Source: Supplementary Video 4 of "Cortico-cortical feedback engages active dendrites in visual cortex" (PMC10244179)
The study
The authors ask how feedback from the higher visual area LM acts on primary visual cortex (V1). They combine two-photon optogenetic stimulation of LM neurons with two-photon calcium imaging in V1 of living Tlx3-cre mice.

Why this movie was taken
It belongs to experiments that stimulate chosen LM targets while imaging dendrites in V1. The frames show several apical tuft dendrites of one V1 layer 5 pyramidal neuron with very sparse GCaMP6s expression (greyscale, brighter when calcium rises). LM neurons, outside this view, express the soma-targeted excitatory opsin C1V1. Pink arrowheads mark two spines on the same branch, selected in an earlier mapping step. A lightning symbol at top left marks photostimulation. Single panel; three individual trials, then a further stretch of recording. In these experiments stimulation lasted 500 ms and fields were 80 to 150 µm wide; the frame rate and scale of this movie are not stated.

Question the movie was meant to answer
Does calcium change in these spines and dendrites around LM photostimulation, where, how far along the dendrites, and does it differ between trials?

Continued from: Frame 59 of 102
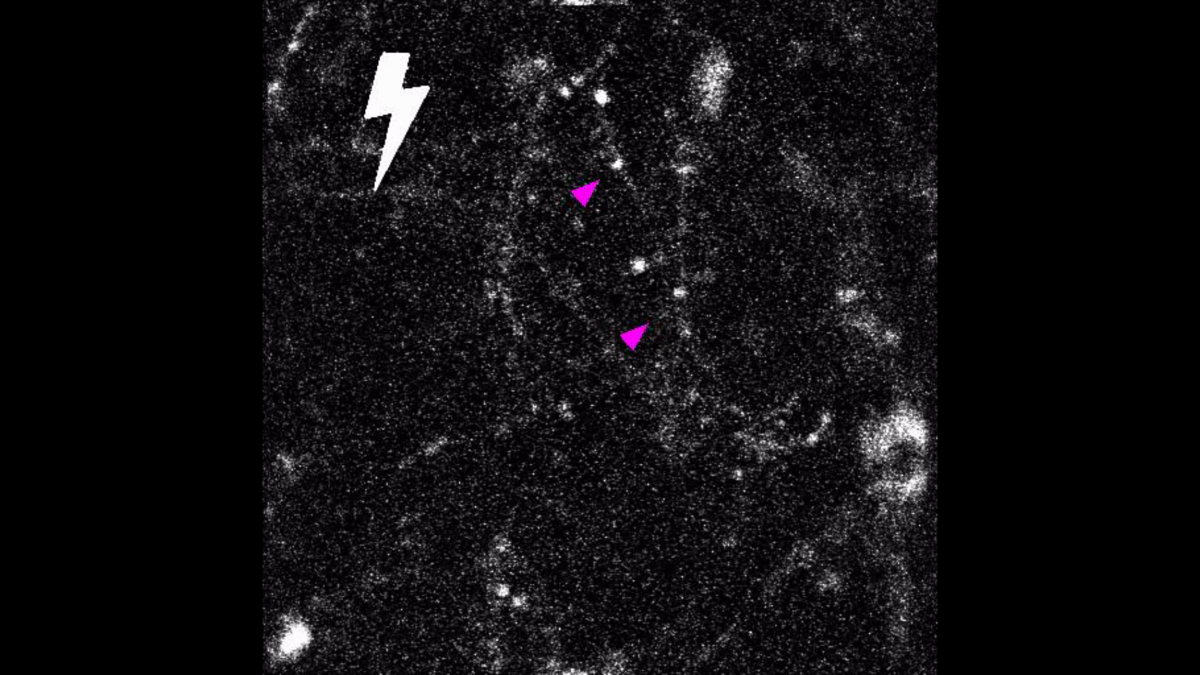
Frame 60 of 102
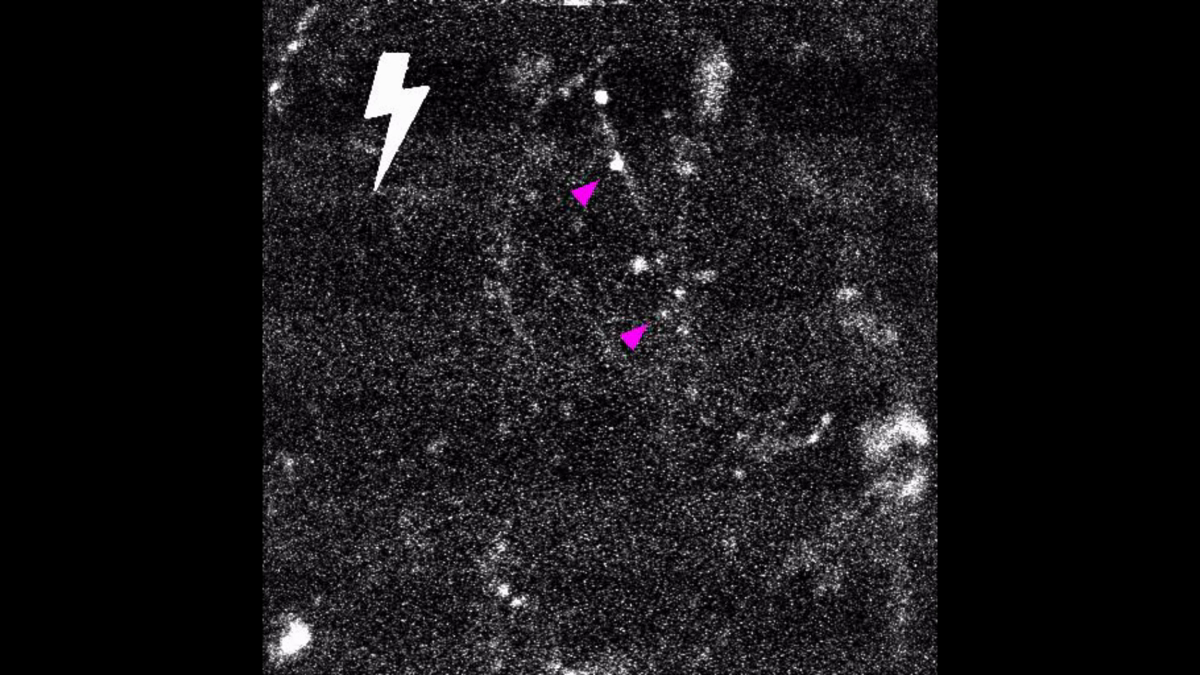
The upper marked spine is now responding to the third LM photostimulation: its spot grows larger and more intense for a second frame, so the tentative rise in the last note holds up. LM axons are probably releasing glutamate onto it again, though a relay through other V1 neurons remains possible. Stimulation haze has returned, but the punctum between the spines stays level under it, so added light cannot explain the gain. The lower spine shows a faint spot that was absent a frame ago, plausibly its own response beginning, but it must persist.

The dendrite on both sides of the upper spine also brightens despite the haze, which did not happen this early in the first two trials. A little calcium is probably entering the adjacent shaft. The signal does not yet extend to the lower spine, and the neighbouring branches do not rise, so it is too early to tell whether this is spillover beside an active spine or the start of a dendritic event. The two puncta near the far end dim somewhat but persist, so they do not signal a focus shift.

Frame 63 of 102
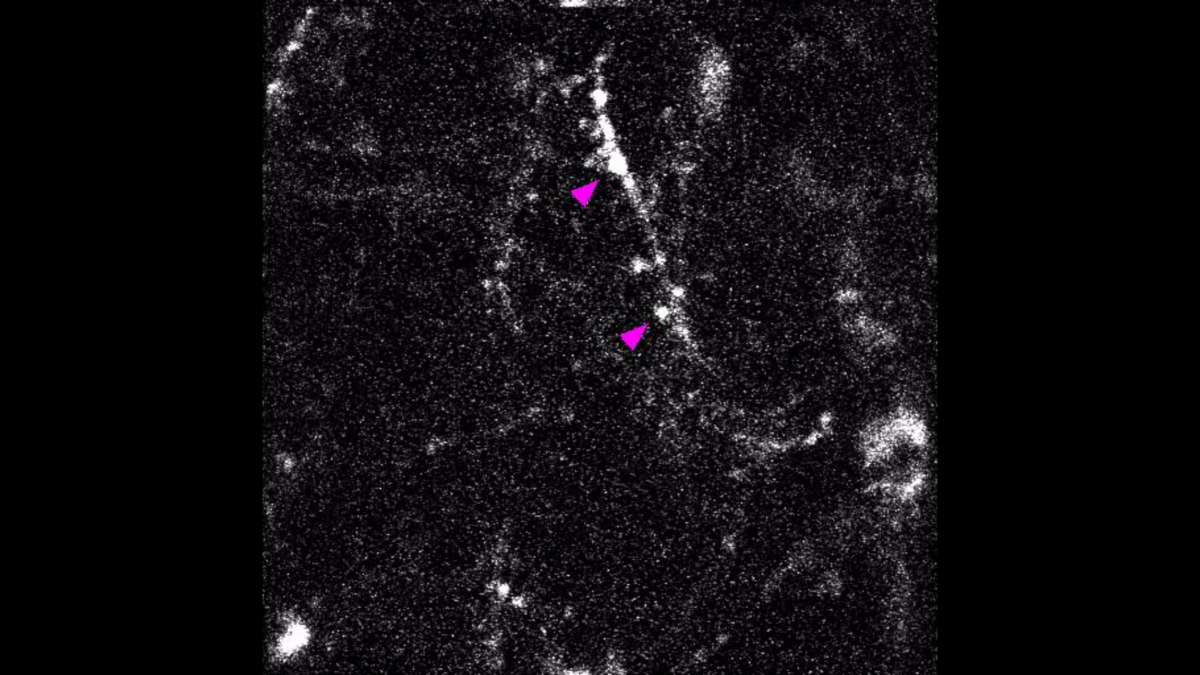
The marked branch now carries calcium in its shaft as well as its spines, unlike in the first two trials. The upper spine enlarges first, the dendrite on both sides of it fills a frame later, and the signal then becomes a nearly continuous line toward the lower spine and just beyond. Several unmarked spines along the same stretch light up with it, and the lower spine becomes a strong, distinct spot. The filled stretch reaches from the branch's far end to a little past the lower spine, about half the field's width, or roughly 40 to 75 µm if this field lies within the study's stated range. The signal holds as haze clears and the stimulation mark disappears.

Calcium diffusion is slow and heavily buffered, so a regenerative depolarization probably opened NMDA receptors or voltage-gated channels along the branch. LM input may have coincided with other input or a more excitable dendrite this time, and the round head beyond the upper spine was already bright beforehand.

The event is local. The signal is strongest around the upper spine, falls off past the lower one, and the neighbouring branches of the same tuft stay at their resting level, which argues against a tuft-wide or back-propagating spike. Such branch-specific transients are known but rare in V1 layer 5 tufts, under 3% in one imaging study (PMC6974354). The level punctum between the spines argues against a focus shift.

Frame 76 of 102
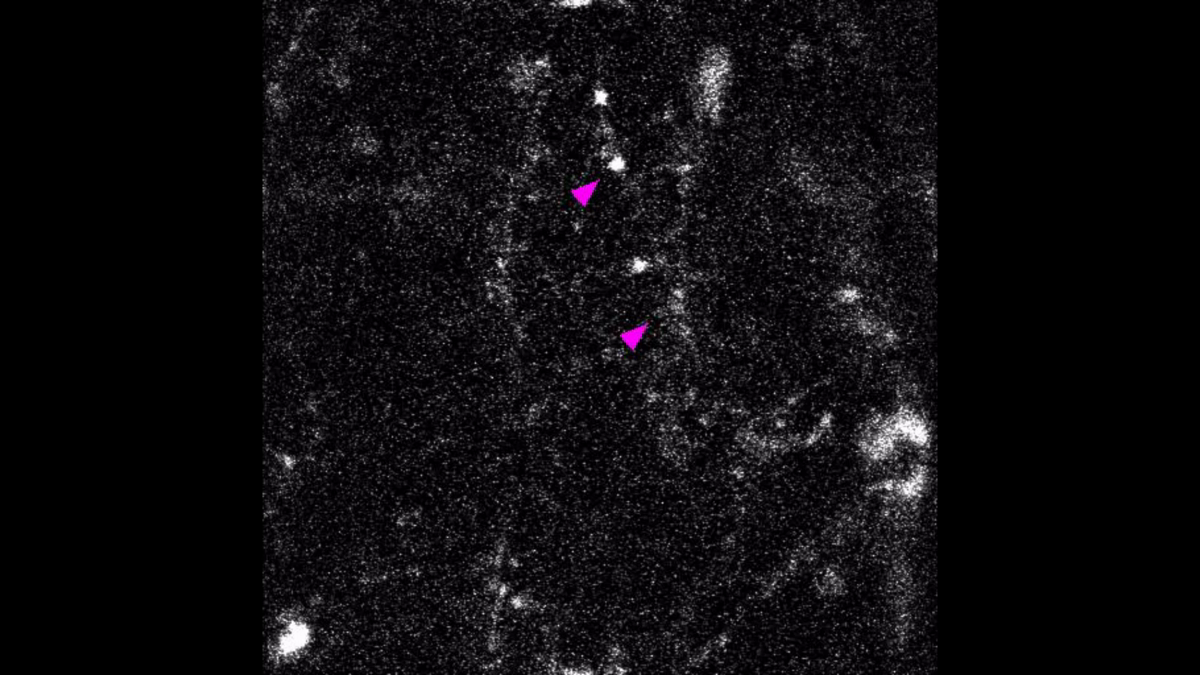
The layer 5 dendrite is clearing the calcium from the third trial. The stretch of shaft between the marked spines breaks up within the first few frames, and the lower spine falls by half in about six and reaches background by about ten, longer than in the earlier trials and in keeping with its larger signal. The shaft next to the upper spine lasts several frames longer, while the upper spine shrinks but is still bright now. The signal retreats toward the upper spine rather than travelling along the branch. That fits calcium being pumped out and buffered in place, with GCaMP6s unbinding adding to the tail. The slow end near the upper spine could mean that more calcium entered there, but a thicker shaft or more indicator would also prolong it.

The punctum between the spines stays steady throughout, so loss of focus does not explain the decay. The round head beyond the upper spine also persists, still brighter than before the stimulus, and may be another loaded spine. The neighbouring branches of the tuft had not risen and show no matching decay, which supports a local dendritic event.

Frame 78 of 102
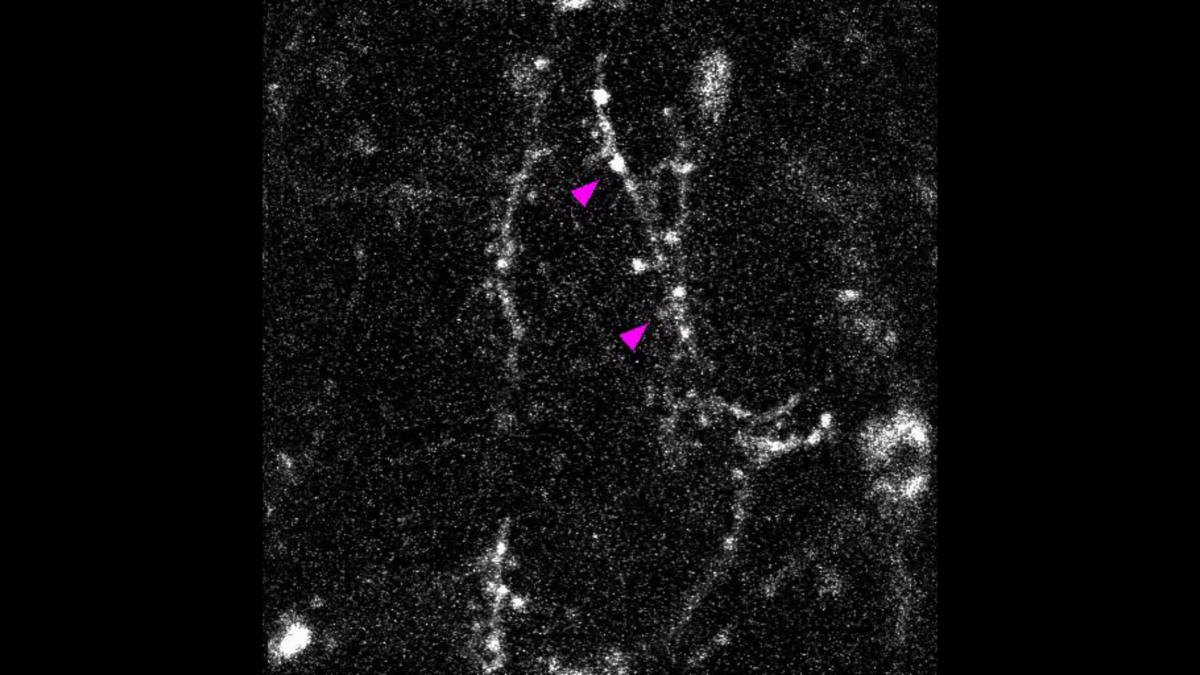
The layer 5 neuron now fires a tuft-wide calcium event with no photostimulation marked, sixteen frames after the third mark was last seen. After a quiet frame, the marked branch, its neighbours and the curved processes farther off all fill within one frame, shafts and puncta together. Diffusion is far too slow for this, so an electrical event probably opened voltage-gated calcium channels throughout the tuft: a burst of back-propagating somatic spikes, or a dendritic plateau spike, possibly both. In other V1 layer 5 cells, almost every tuft event has a somatic counterpart (PMC6974354), so this neuron's soma probably took part. Spontaneous or visual drive is more likely than LM stimulation.

The large patches and the punctum between the marked spines stay level and sharp, which argues against a focus shift. Because the patches do not join even this event, they probably do not report this neuron's activity.

The contrast with the third trial is direct. There the signal stayed on one stretch of branch while the neighbouring branches remained at rest, whereas here those same branches rise together, which strengthens the case that the third was local.

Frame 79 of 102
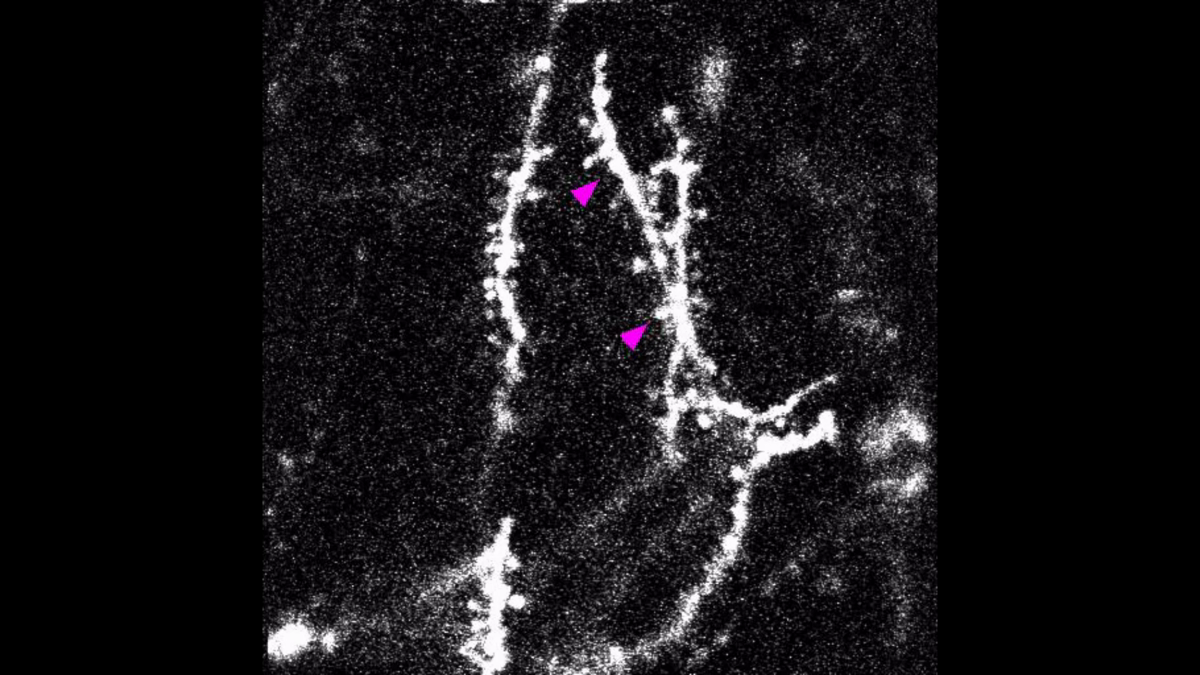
The tuft-wide event is still building: calcium climbs in every branch of the layer 5 tuft within one more frame, until the shafts saturate the display. The large patches do not rise, so neither focus nor added light explains it. The two-step climb probably combines GCaMP6s's slow rise with continuing entry through voltage-gated calcium channels, as expected from a somatic spike burst, a dendritic plateau or both. No branch clearly leads, so the starting point stays unknown.

Spines now stand out along all the branches, including one beside the lower arrowhead, so spine calcium here no longer identifies active synapses. The marked branch visibly meets its neighbour near the lower spine. Trial three's signal, weaker and confined to the marked branch, stopped just past this point without filling that neighbour.

The punctum between the marked spines barely gains even now, so it probably belongs to another process. That makes it a useful focus check but no guide to calcium in the marked branch.

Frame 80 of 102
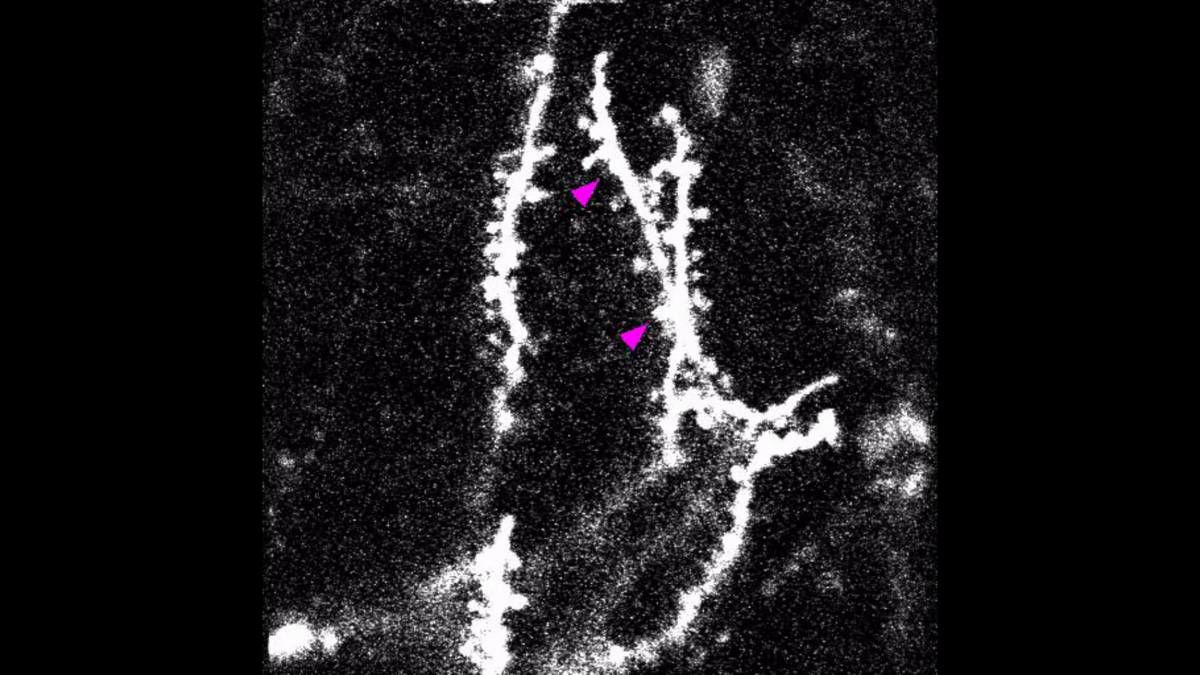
Calcium in the layer 5 tuft is still climbing for a third frame. The saturated shafts can show little further gain, but dimmer parts still do: spines along the neighbouring branch and the more distant dendrite sharpen, and weaker shaft segments fill in. The dendrites look thicker mainly because their blurred edges now reach the display limit, not because they swell.

A rise this long and uniform probably reflects a somatic spike burst, a dendritic plateau, or both, with GCaMP6s lagging behind the calcium entry. Without the frame rate, the duration of channel opening cannot be separated from the indicator's delay.

Diffuse streaks between the sharp branches also strengthen, probably from out-of-focus dendrites of the same cell, so the event likely extends beyond this plane. The gap in the distant dendrite stays dim, perhaps where it leaves focus. The large patches and the punctum between the marked spines stay level, which supports their belonging to other processes.

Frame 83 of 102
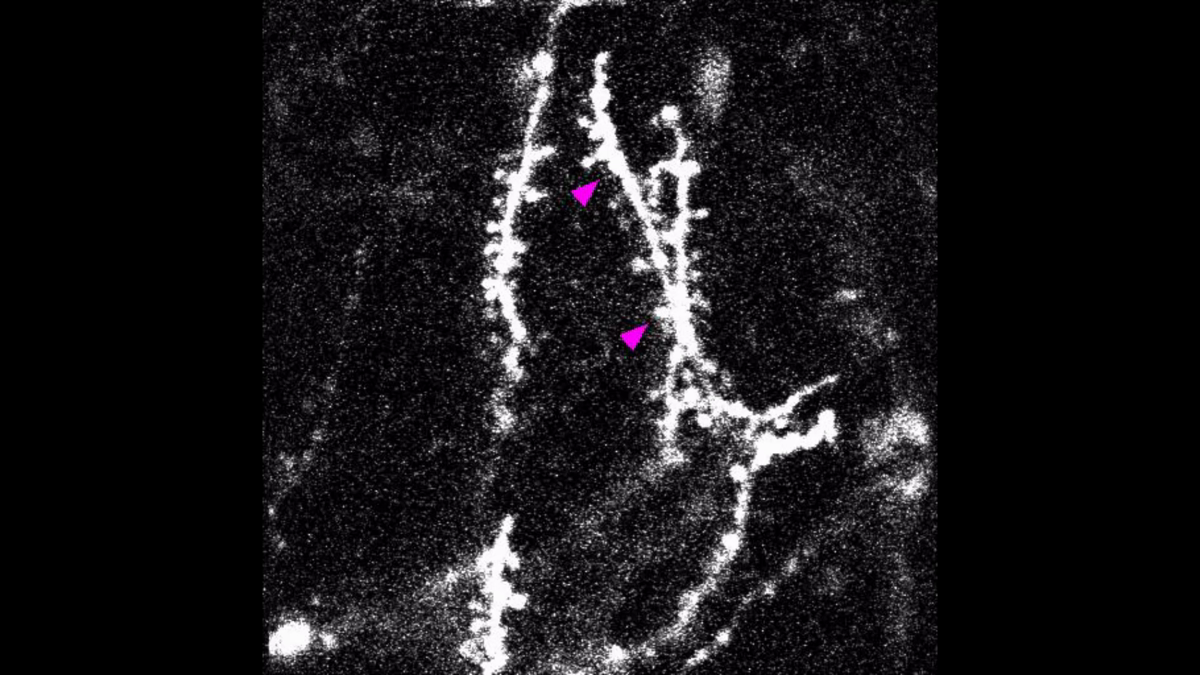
The tuft-wide calcium event has passed its peak, and the layer 5 dendrites are starting to clear their load. The branches hold near their maximum for about another frame. Their saturated outlines then narrow, dimmer segments break up and the diffuse streaks between branches weaken. The decline is broad, unlike trial three's retreat toward one spine, as expected if channels opened throughout the tuft and have now mostly closed. Pumps and buffers are probably removing calcium, with slow GCaMP6s unbinding stretching the tail. The distant curved dendrite fades to isolated bright puncta, while thicker segments stay saturated, which hides how far they have fallen.

A beaded process near that dendrite emerges as the tuft dims, along with a faint strand at the opposite edge. They are probably not part of this event: another cell's axons becoming active, or a slight focus shift, could explain them. A shift could also contribute to the local fading, although the punctum between the marked spines stays visible.

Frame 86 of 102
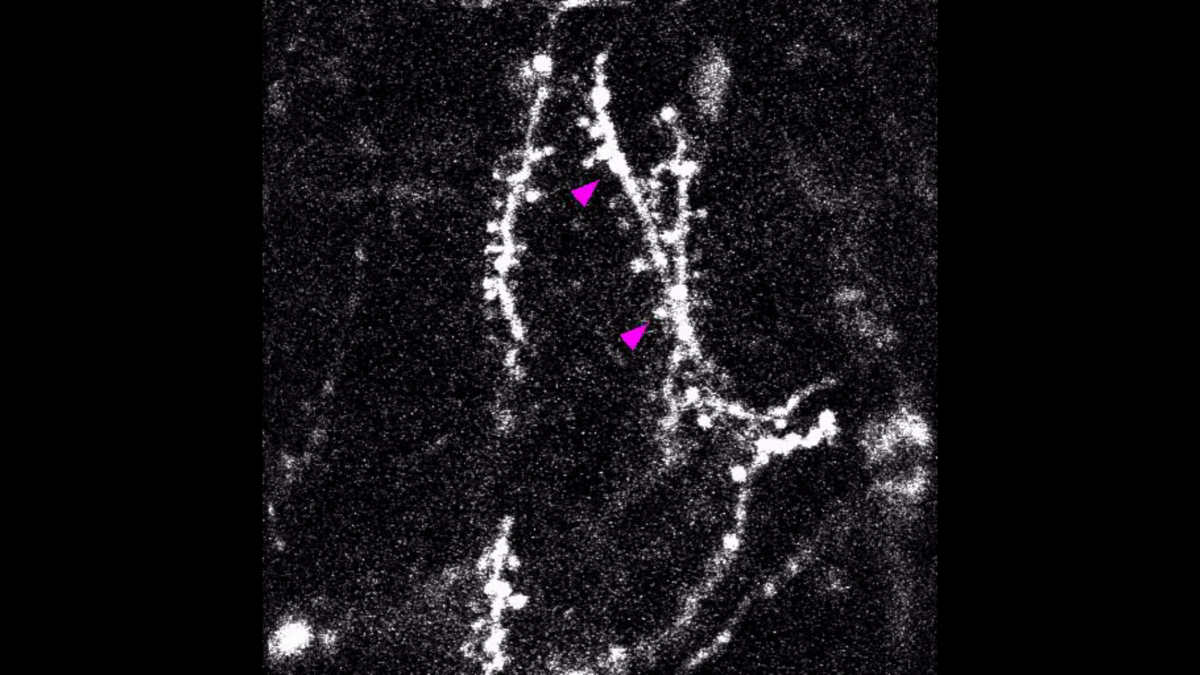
The layer 5 tuft keeps clearing calcium from the unmarked event, gradually and in all branches at once, with no second rise. Shafts of the neighbouring branch, the distant dendrite and the curved dendrite thin and drop below the display limit, and the diffuse streaks from out-of-focus dendrites almost vanish. Calcium channels have probably largely closed, leaving pumps, buffers and slow GCaMP6s unbinding to set the pace.

Many spine heads and round puncta now stand out against their dimming shafts. Some heads may have taken up extra calcium through NMDA receptors, but saturation hid their starting levels, so this need not mean slower clearance.

The shaft near the upper marked spine and the thick side segment stay brightest. Greater loading is possible, but so are greater thickness or better focus. The beaded process near the curved dendrite holds fairly steady as the tuft falls, supporting a separate origin, and the steady punctum between the marked spines argues against focus loss as the main cause.

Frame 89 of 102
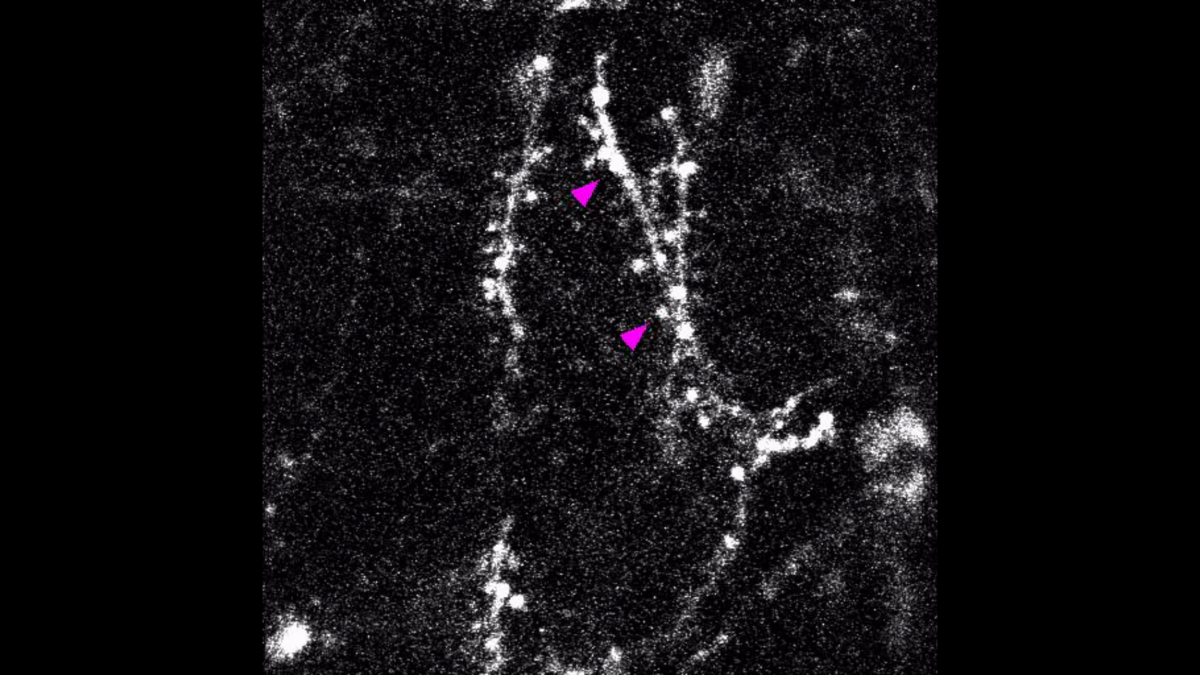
The layer 5 tuft is still returning toward rest, and no second calcium event interrupts the decline. Over three frames, shafts on all the branches dim gradually: the junction below the lower marked spine breaks into separate spots, and the neighbouring and curved dendrites become grainy. Pumps, buffers and slow GCaMP6s unbinding probably set this pace, with channels largely closed.

Many small spines fade with their shafts, while a subset of round heads stays bright. Those heads may have taken up more calcium through NMDA receptors, or simply hold more indicator or sit in better focus, so their persistence does not identify LM synapses. The thick side segment and the shaft near the upper marked spine remain brightest.

The beaded process, which I called fairly steady, now fades along with the strand at the opposite edge. That could be another cell's calcium clearing or a slight focus shift, so its separate origin is less certain. The punctum between the marked spines stays sharp, so focus does not explain the tuft-wide decline.

